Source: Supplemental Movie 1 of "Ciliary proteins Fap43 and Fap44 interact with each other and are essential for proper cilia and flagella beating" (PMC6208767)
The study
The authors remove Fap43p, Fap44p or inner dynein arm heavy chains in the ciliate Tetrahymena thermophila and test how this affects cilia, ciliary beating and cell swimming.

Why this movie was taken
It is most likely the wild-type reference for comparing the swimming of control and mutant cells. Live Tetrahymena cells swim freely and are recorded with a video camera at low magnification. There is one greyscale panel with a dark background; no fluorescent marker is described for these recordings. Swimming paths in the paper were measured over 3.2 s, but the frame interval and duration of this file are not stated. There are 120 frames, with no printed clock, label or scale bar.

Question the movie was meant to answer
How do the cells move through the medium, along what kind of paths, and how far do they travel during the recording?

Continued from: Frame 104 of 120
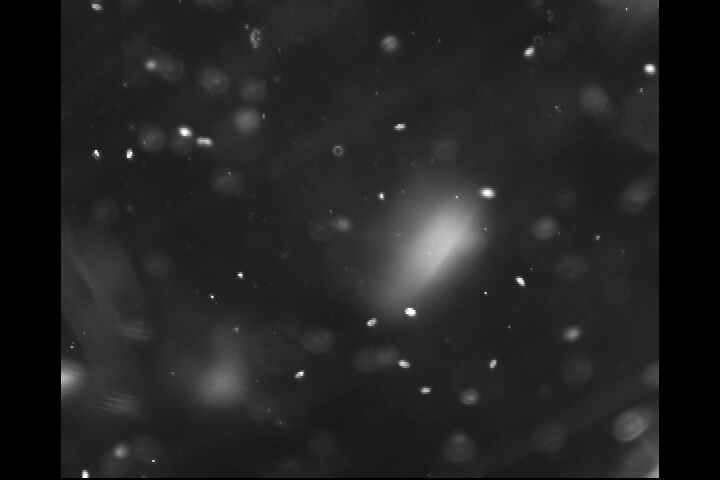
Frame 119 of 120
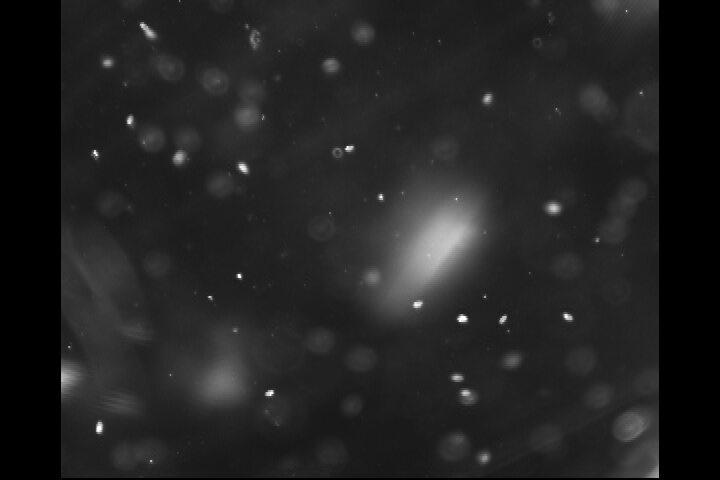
The cells are still beating forward, most covering about three and a half to five body lengths in fifteen frames with no visible reversal. The cell near the bottom right repeats its helical cycle: its axis goes from up-right to upright and back as it climbs, in roughly fifteen frames, and its path weaves with it. Ciliary rows that drive spin as well as thrust probably set this rhythm. The cell right of centre rocks similarly, though spin remains unseen.

The upper-left encounter now resolves: the two cells overlap, pass and separate without backing up. As they overlap, the two-lobed body swings from nearly level to steeply down-left within about three frames, faster than its earlier rocking, then rounds up and covers less distance. Contact may have deflected it, or it may be tilting in depth; a typical avoiding reaction is not seen.

At the top left, two cells meet. One crosses alone until a second comes in beside it from the field's edge, about frame 105. They travel side by side, forming a V, then line up end to end and head down-right as one long body at ordinary speed. This is two cells in tandem, touching or overlapping in depth, rather than a dividing cell.

Overall, sustained, mostly gently curved paths suit a wild-type reference, but cannot prove genotype; without a time or length scale, absolute speed stays unknown.

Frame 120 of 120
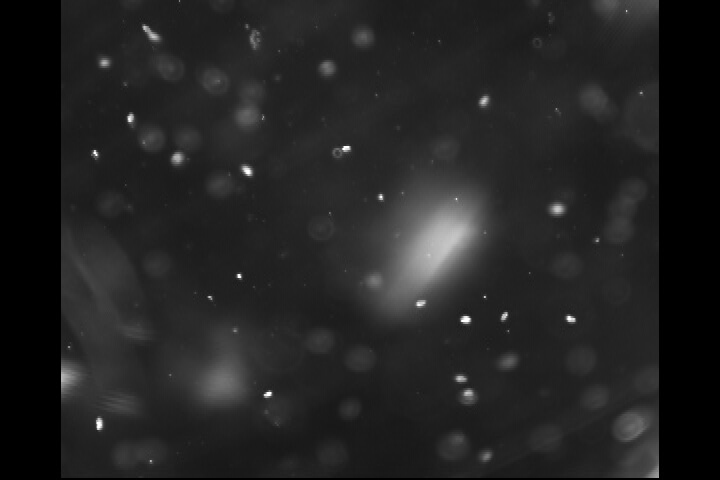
The cells are still beating forward in the last frame, with no visible stop or reversal. Most in-focus cells, and several blurred ones, advance by about a third of a body length, while fixed specks beside them stay put. This matches the pace over the previous fifteen frames, so ciliary thrust shows no sign of fading at the end. A few cells can be followed almost throughout, and they have swum roughly 27 to 40 body lengths in 120 frames; others left the field or swam in depth and cannot be followed that far.

The two tandem cells at the top left also move ahead together, down-right at an ordinary pace. They still share a heading after meeting, but their images may only overlap, so one step cannot show whether they are attached or pushing on each other. It is also too short to add evidence on body rocking or spin.

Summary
Tetrahymena swims by beating hundreds of cilia, in which dyneins slide microtubule doublets and the axoneme converts sliding into bends. Outer arms mainly set beat frequency. Inner arms, including the I1/f dynein tethered by the Fap43p/Fap44p complex, shape the bend. Cilia and dyneins are not resolved here, so cell motion is the only readout.

From frame 1 to 120 the cells swam forward on independent headings while nearby specks stayed almost fixed, which rules out bulk flow. Most advanced about 0.2–0.4 body length per frame, with no visible reversal or slowing by the end. Many paths weave gently, with the body axis swinging at a similar rhythm, about every 8–15 frames. Two cells coiled clockwise: one at upper left made two turns of about 20 frames each (1–43) and left the field near 64; another circled about every 11–12 frames (about 8–100), before, beside and beyond a clump, drifting some six body lengths and fading out of focus. Cells crossed without avoiding reactions (55–67, 81–96, 104–119), probably often at different depths. A two-lobed body, probably a dividing cell, stayed joined from frame 1 to about 104. Two separate cells met at the top left and then swam in tandem (105–120).

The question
The movie answers largely. Most cells swim steadily forward on straight or gently curved paths; for the tracked cells, net displacement is typically about 98% of smoothed path length. The paths are probably shallow helices: the weave spans roughly a fifth to two-fifths of a body length and repeats about every two to four body lengths. With a body of about 50 µm, that is near the pitch of 129 ± 29 µm measured for T. thermophila by three-dimensional tracking [PMC8531007]. Spin itself is never seen. Distance is only relative: cells followed almost throughout covered about 27–40 body lengths, while others left the field or focus, and depth motion is lost in projection. Without a scale or frame interval, absolute speed and comparison with the 3.2 s paths are impossible. Four other recordings of this study, whose genotypes I do not know, show slower and less straight swimming per frame, if scale and frame rate are the same. That suits wild type here but cannot prove it.

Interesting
1. Two cells coiled clockwise as viewed while most neighbours swam nearly straight. Both coils advanced and blurred, so they are probably helices seen nearly end-on. Known Tetrahymena helices are right-handed [PMC8531007], so clockwise turning would mean swimming away from the viewer, if the image is not mirrored. I am confident of the turning and fairly confident that the clump did not cause it. An uneven stroke remains possible. Three-dimensional tracking could separate these.

2. The weave of path and axis could report rotation rate and helical pitch, which altered inner-arm activity might change. The clearest case climbed the left side with a steady 14-frame rhythm (28–120). Confidence is moderate, since spin is unseen. Surface-marked cells filmed at a known frame rate, compared with FAP43 and FAP44 knockouts, would test it.

3. The two-lobed body swam as one for over 100 frames, somewhat slower than the median, rocking like its neighbours. If it is dividing, the cilia of both halves must push in a coordinated direction. Confidence is moderate: chance pairs parted within a few frames, but the late tandem pair shows that two cells can look alike for a while. Higher magnification with a nuclear stain, followed through separation, would decide.

